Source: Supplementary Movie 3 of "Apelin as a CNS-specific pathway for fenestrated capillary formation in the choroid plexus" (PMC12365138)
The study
The authors use living zebrafish embryos and larvae to examine Apelin, a secreted peptide signal, and its receptors in the developing brain vasculature. They ask which cells express the ligand gene apln and how different types of brain vessel form.

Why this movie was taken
It is part of following apln-reporter cells in the larval brain over time. The larva is TgBAC(apln:Venus-PEST); Tg(kdrl:Hsa.HRAS-mCherry); no mutation or drug treatment is stated. Venus-PEST is a short-lived fluorescent protein reporting apln promoter activity; kdrl-driven membrane mCherry marks endothelial cells. The colours are not keyed in the file, but yellow should be Venus-PEST and grey the vessels. Single panel, confocal time-lapse, anaesthetised larva in agarose at 28.5 °C. Stated age 80-98 hours post fertilization; the printed clock runs from 0 to about 16 h 40 min in 13 frames (about 83 min apart if evenly spaced). Scale bar 25 µm. Individual vessels are not labelled.

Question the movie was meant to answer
How do apln-reporter cells behave over this period relative to the vessels, in position, shape and brightness?

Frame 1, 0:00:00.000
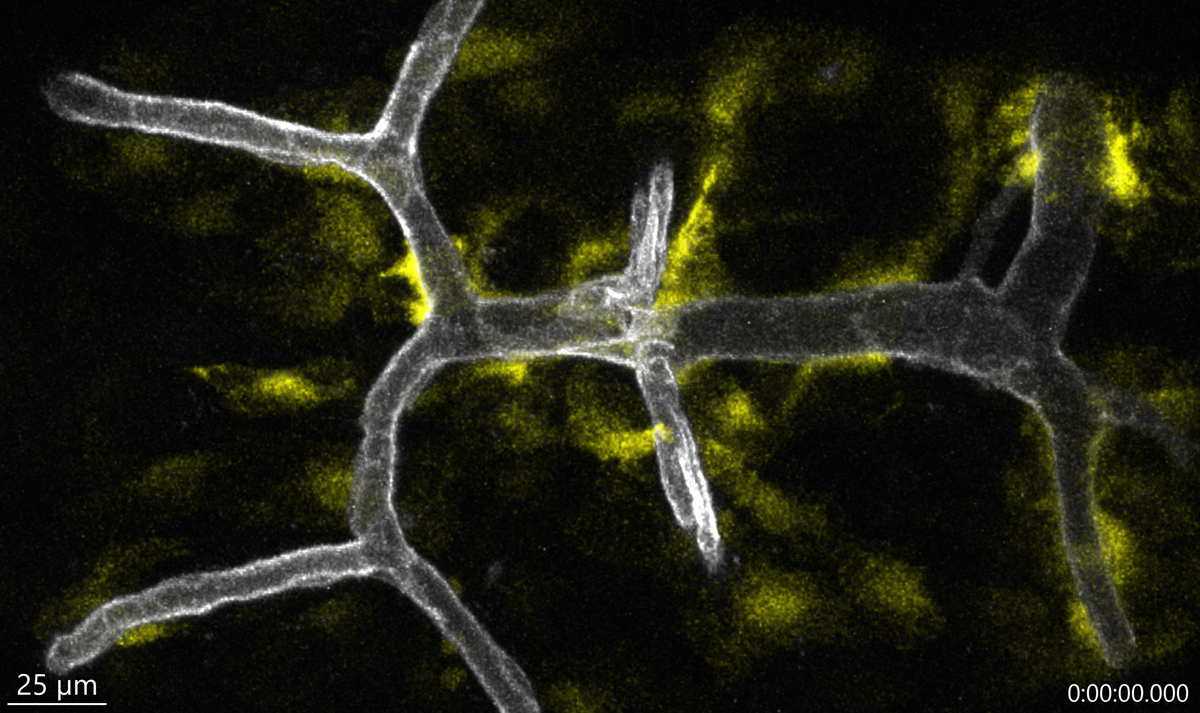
The Apelin-producing cells here lie mostly alongside the brain vessels rather than forming their walls. Endothelial cells, outlined by membrane mCherry, form a network whose layout suggests a dorsal view of the midbrain and hindbrain. The trunk is probably the dorsal longitudinal vein, its fork the mesencephalic veins, and the broad vessel at its other end a posterior cerebral vein, where hindbrain choroid plexus vessels form (PMC7840183). The two slender branches crossing the trunk are probably the middle cerebral vein, the older vessel from which the trunk sprouts at about 45 hours; their dense, paired membranes fit that vein intermingling with the mesencephalic artery (PMC13078597). Blunt ends may simply leave the imaged volume.

Apelin is a secreted peptide that acts through Aplnr receptors, and in other vascular beds it promotes endothelial migration and sprouting. Its source therefore matters: in the zebrafish trunk, neural progenitors express apln and sprouting vessels follow them (PMC11225789). Venus-PEST reports promoter activity, not the peptide, and its rapid turnover lets brightness follow changes in expression over hours.

Expression is uneven now. The strongest cells hug vessels, including one with pointed processes at a branch junction and others flanking the broad vessel. Another reaches one slender branch, whereas many dimmer cells, possibly neural, lie in the surrounding tissue. The shapes of the strong cells suggest fibroblasts or mural cells, but overlap in projection cannot exclude some endothelial expression. The movie will test whether these cells move, reshape or change expression relative to the vessels.

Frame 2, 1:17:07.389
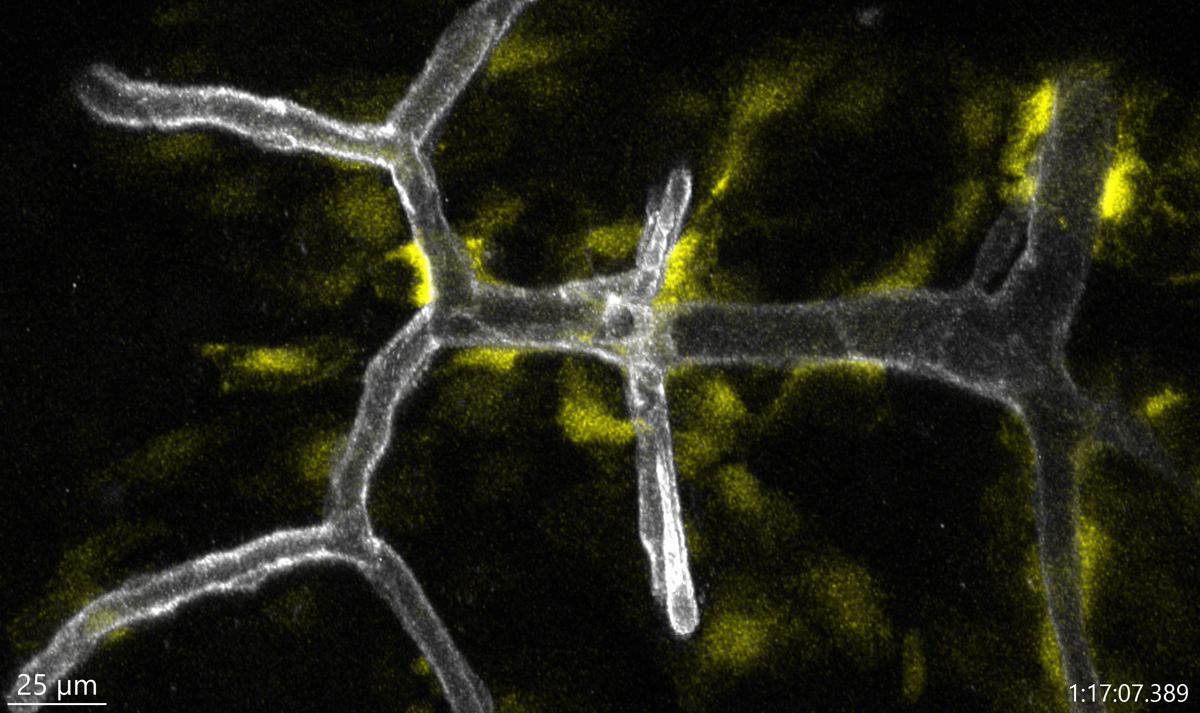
Over this first hour or so, the Apelin-producing cells hold their positions beside the vessels. The strong cell at the trunk's branch junction still hugs the endothelium, others still flank the broad vessel, and one still touches the slender branch. Staying with the same vessel segments while the network shifts suggests they are anchored in the perivascular tissue rather than migrating. Only their outlines change: the junction cell lies flatter against the wall with less prominent pointed processes, and the cell off the vessel has a reshaped end. Because Venus-PEST turns over quickly, their persistent signal implies ongoing apln transcription.

The endothelial network keeps its branching plan. One slender branch looks about 15 µm longer and now ends in a rounded tip, but branches also changed angle, so tilt or depth could explain this as well as growth. Its dense membranes form a narrow strand beside a paler tube, which fits two adjoining vessels.

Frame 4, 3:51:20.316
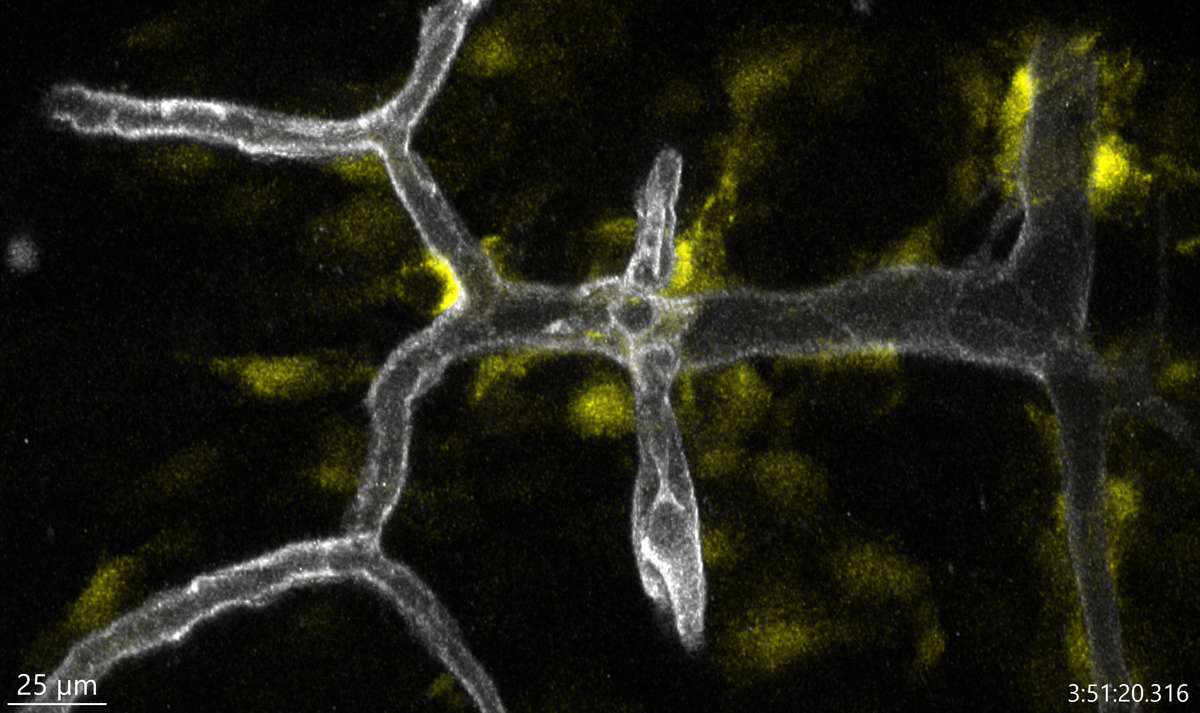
The apln-expressing cells remain at their vascular posts but remodel their shapes. The cell beside the trunk's slender branch withdraws the process that reached the endothelium and rounds up by the end of this interval, while staying next to the vessel. The cell at the branch junction now cups a dark core about 12 µm across, with its strongest reporter against the vessel wall. That core could be a large vacuole or an unlabelled cell it wraps around. Venus-PEST falls by about a fifth across the field while mCherry holds, with dim interstitial cells fading more than the strongest perivascular ones; lower transcription or bleaching could contribute.

The endothelium also changes. At the trunk's junction with the broad vessel, a thin strand appears and extends from about 18 to 35 µm alongside that vessel, probably a new sprout, though tilt may bring it into view. The longer slender branch widens by roughly 40%, mainly in the second half, as its dense strand gives way to forked membranes around darker spaces. Lumens may be expanding or contacts rearranging, though rotation of paired tubes could look similar. The persistent partition fits adjoining tubes.

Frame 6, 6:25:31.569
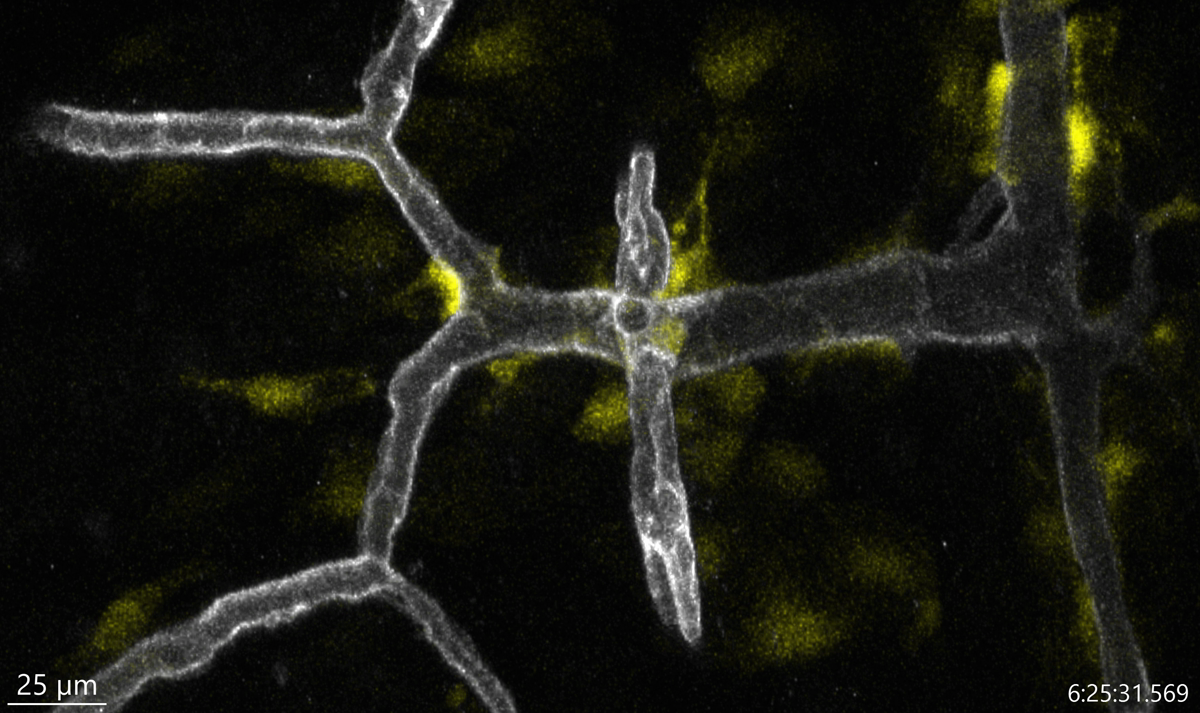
The endothelium is building an arch where the trunk meets the broad vessel. The thin strand there curves back toward the broad vessel by mid-interval, then thickens and nearly encloses an oval opening, while the tributary leaving its base thins to a thread. Sprouting and remodelling beside the forming choroid plexus would fit, although tilt could contribute. A process from an apln-expressing cell lies at the arch's outer corner, so Apelin could be released close to it.

The Apelin-producing cells keep their perivascular places. Beside the broad vessel, a strong, rounded cell flattens along the wall into a strip roughly 17 µm long, probably by spreading over the vessel surface. The junction cell's ring opens as its far rim dims, but its bright crescent stays concave around a darker pocket, so a neighbour it cups remains possible. Near the slender branches, another cell keeps remodelling fine, forked processes. Venus-PEST falls by about a quarter overall, so apln transcription is probably declining, with some bleaching possible.

The longer slender branch narrows from about 19 to 15 µm at its broadest but stays wider than at first, so rotation or rearrangement remains likelier than steady lumen expansion.

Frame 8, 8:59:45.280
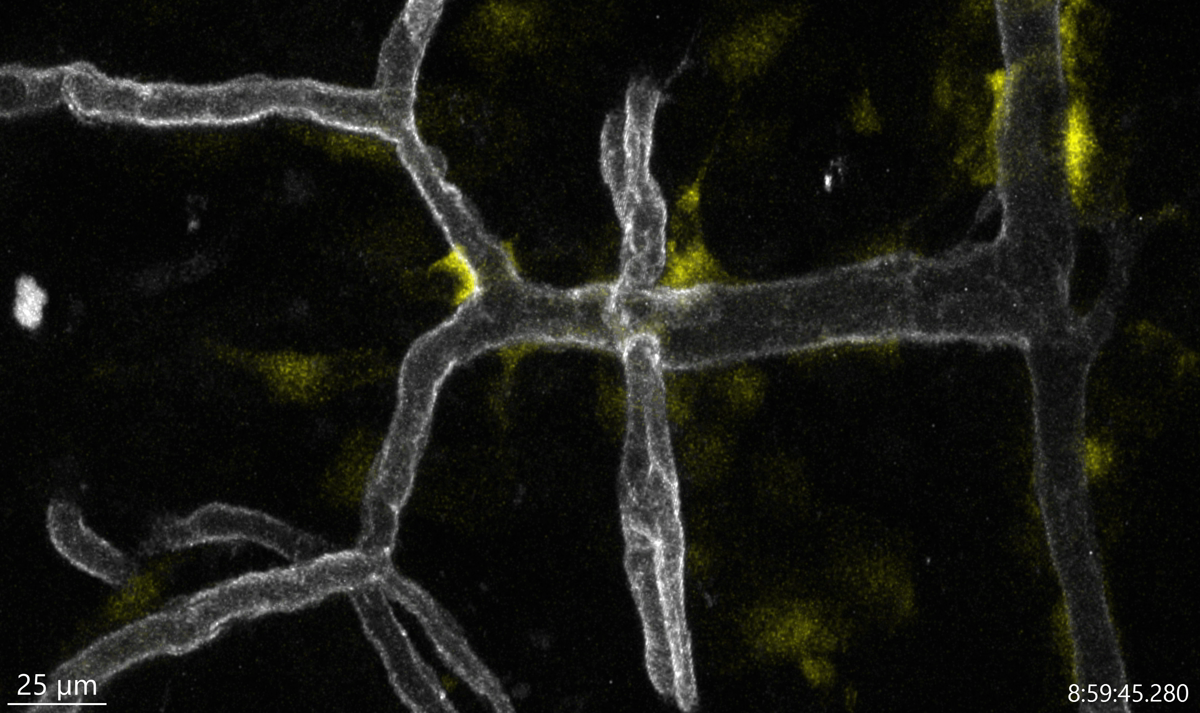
The endothelium begins to send out fine processes from the shorter slender branch: a faint thread stands at its tip by mid-interval, and by the end a clear process about 20 µm long projects from it. These resemble filopodia of an awakening sprout. At the broad vessel, the arch now joins the vessel wall and closes into a loop, its opening shrinking from about 25 by 12 to 22 by 9 µm as its rim thickens.

The Apelin-producing cells stay beside their vessels while reporter falls by about a third across the field. One just below the slender branches' crossing disappears in the first half. On the broad vessel the strip-like cell stays strong while its partner on the opposite wall dims about three times as much, so apln transcription may be falling unevenly, though depth could also remove signal. The junction cell keeps its crescent, whose pointed ends now stand clear around a dark pocket, and the cell by the slender branches gathers its forked processes into a tapered body with a fine thread.

Curved tubes appear near the lower fork, already wide and absent about 77 minutes earlier, so these are probably existing vessels entering the imaged depth. Both slender branches also look about 15 µm longer, which the same change weakens as evidence of growth.

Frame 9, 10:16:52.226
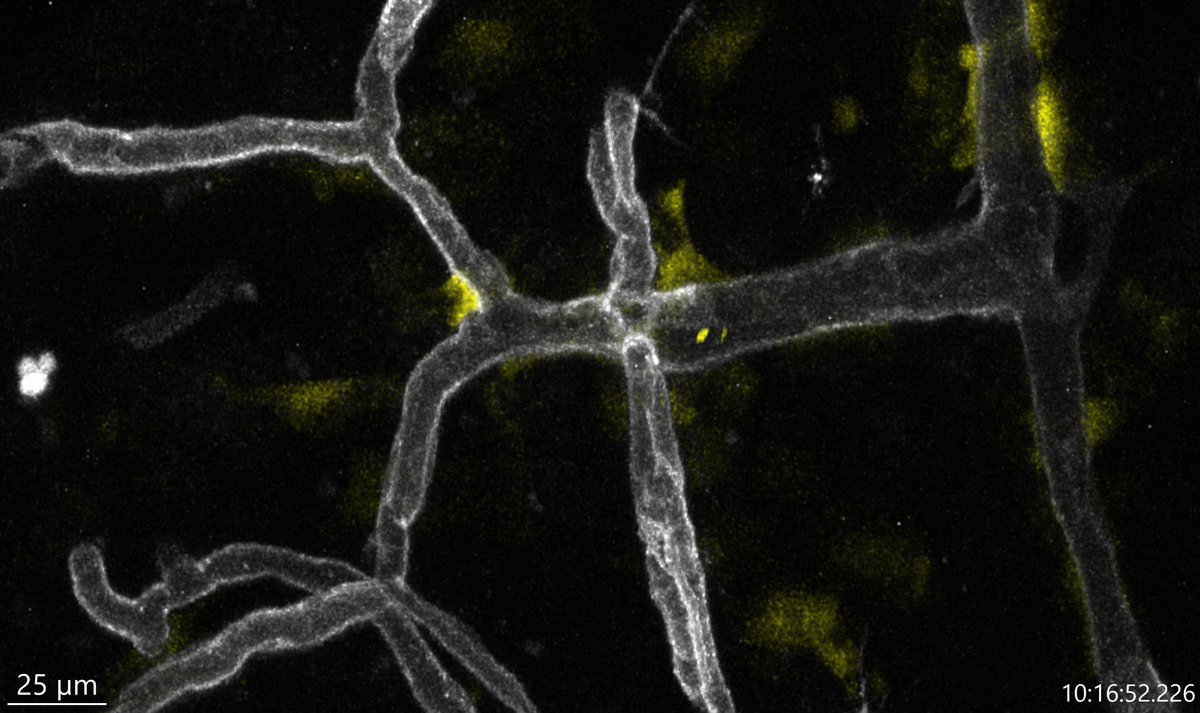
The endothelium at the tip of the shorter slender branch is now actively exploratory. Its upper process lengthens from about 20 to at least 25 µm, reaching the edge of the field, and a second, about 15 µm long, projects from the same tip. These resemble filopodia, although the branch body itself hardly lengthens. Another filopodium-like process, over 20 µm long, enters from the field's edge beyond the longer slender branch and lies beside a dim apln-expressing cell, probably from another sprout. The loop at the broad vessel keeps thickening around a narrower opening.

Depth still confounds the rest of the network: a faint tube segment about 35 µm long becomes clear in the tissue left open by the trunk's fork. The curved tubes near the lower fork now look continuous. They may have anastomosed, but a join previously outside the imaged depth is likelier.

The Apelin-producing cells keep their perivascular places. The junction cell draws its points into a more compact body against the wall, and the cell beside the slender branches loses its fine thread while staying attached. Venus-PEST stays strong on one wall of the broad vessel although field signal drops by a fifth; the isolated specks within the trunk are too small and abrupt to suggest endothelial expression.

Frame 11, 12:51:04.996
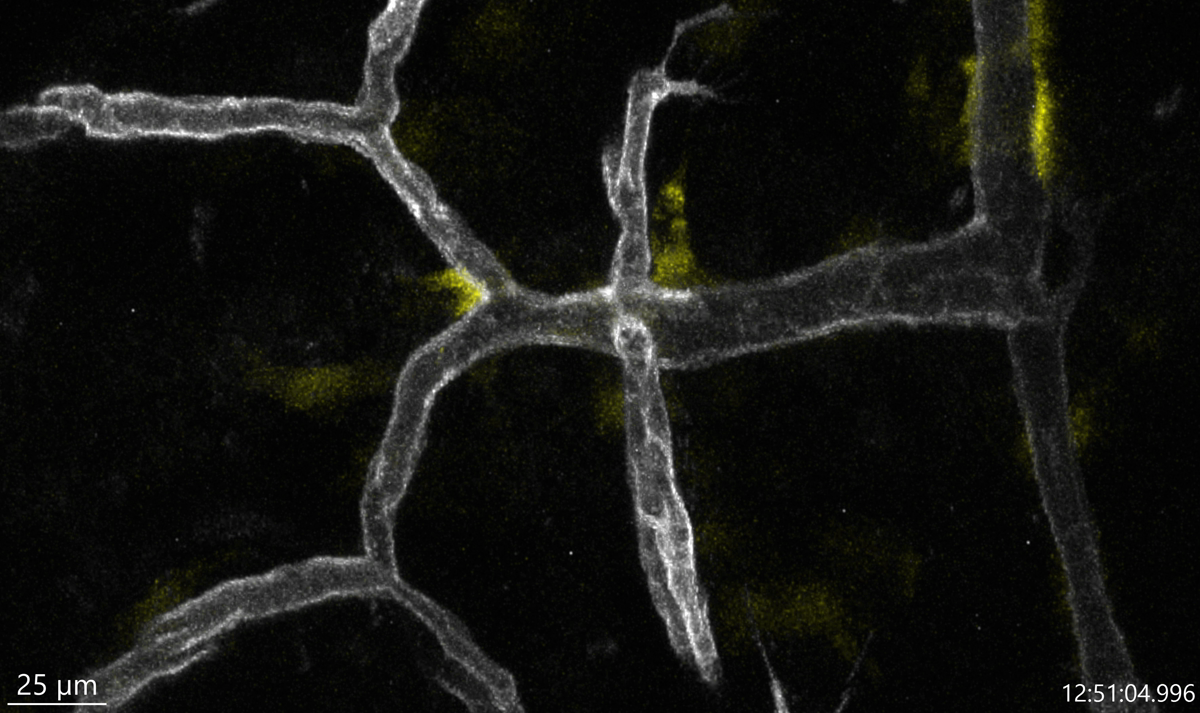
The endothelium at the tip of the shorter slender branch keeps probing, which strengthens the case for an active sprout. Its upper process bends and its outer segment thickens beyond a thin base, while the side process becomes a stout stem about 14 µm long ending in several fine filaments. The branch body advances by about 8 µm, so exploration still outpaces elongation. The process beyond the longer slender branch forks in the first half, and by the end two filopodia-like processes, each over 20 µm, enter from the field's edge, one crossing the dim apln-expressing cells there in projection. They probably belong to another sprouting vessel. No vessel contact is visible.

The curved tubes near the lower fork vanish by the first half, confirming that they were existing vessels passing through the imaged depth, and the longer branch's earlier lengthening was probably the same effect.

The Apelin-producing cells hold their places: the junction cell regrows points, and the one beside the exploring sprout becomes a narrow, clumpy column. Venus-PEST fades in cells near the longer branch, through lower apln transcription, bleaching or depth, but stays strong along one wall of the broad vessel.

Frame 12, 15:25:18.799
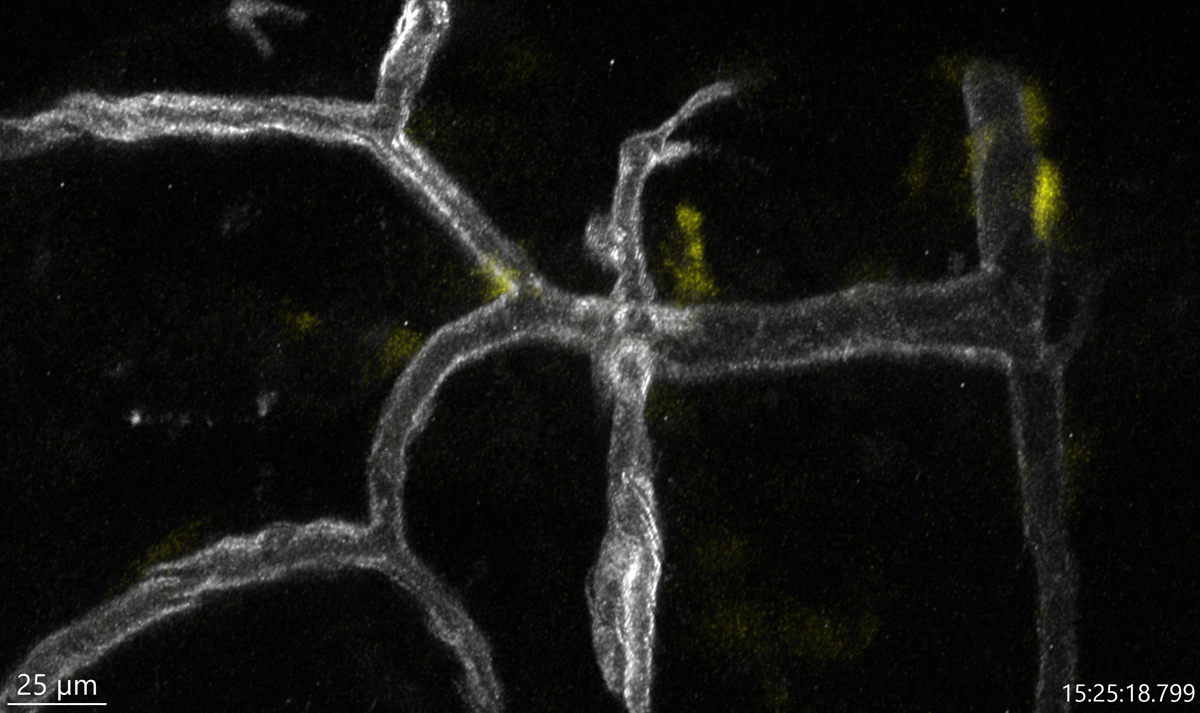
The endothelial sprout at the tip of the shorter slender branch is consolidating one process. Its upper extension becomes a thicker, ribbon-like arm about 25 µm long with a fine end, while the side process shrinks to a stub with only faint threads. A tip cell may be favouring one direction among competing protrusions; no lumen or new connection is visible. The branch body looks shorter, but the broad vessel's upper end now stops abruptly, so tissue tilt probably explains both.

The longer slender branch swings and extends beyond the field, bulging to about 17 µm around several internal membranes. An enlarged ring where it crosses the trunk looks like a lumen seen partly end-on, so rotation is again likelier than rapid growth. The processes beyond its tip are gone, leaving their sprout origin unconfirmed.

The apln-expressing cell beside the sprout persists as a clumpy column. Venus-PEST weakens in the junction cell and beneath the crossing, but stays strong along the broad vessel, so apln transcription is probably becoming more uneven, although depth contributes.

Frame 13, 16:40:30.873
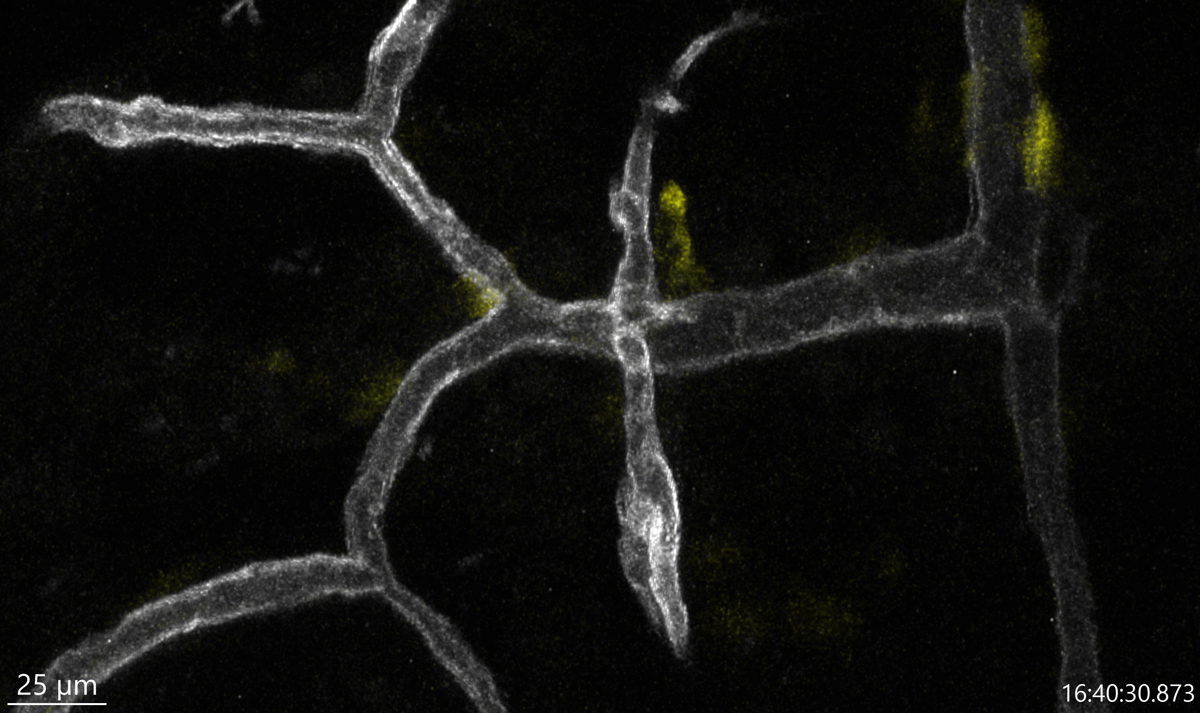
The endothelial sprout on the shorter slender branch keeps its favoured arm, now about 30 µm long, brightest along its middle and curving away to a fainter, slightly splayed end, while the competing side process remains a small stub. This supports selection of one leading protrusion; no new connection or open lumen is visible in the arm. The branch body regains about 7 µm, but the broad vessel again reaches the field's edge, so part of that gain is probably tissue tilting back.

The same tilt explains why the longer slender branch now tapers to a point inside the field and another vessel ends bluntly; neither need have regressed. The ring at the trunk crossing shrinks, as expected for a tube viewed at a changed angle.

The apln-expressing cell beside the sprout gathers its strongest Venus-PEST into a rounded head above a fainter tail, holding its peak while the junction cell stays dim and interstitial cells approach background. After nearly 17 hours, the followed cells remain perivascular: they reshape and lose reporter to different degrees without visibly migrating along vessels or joining their walls.

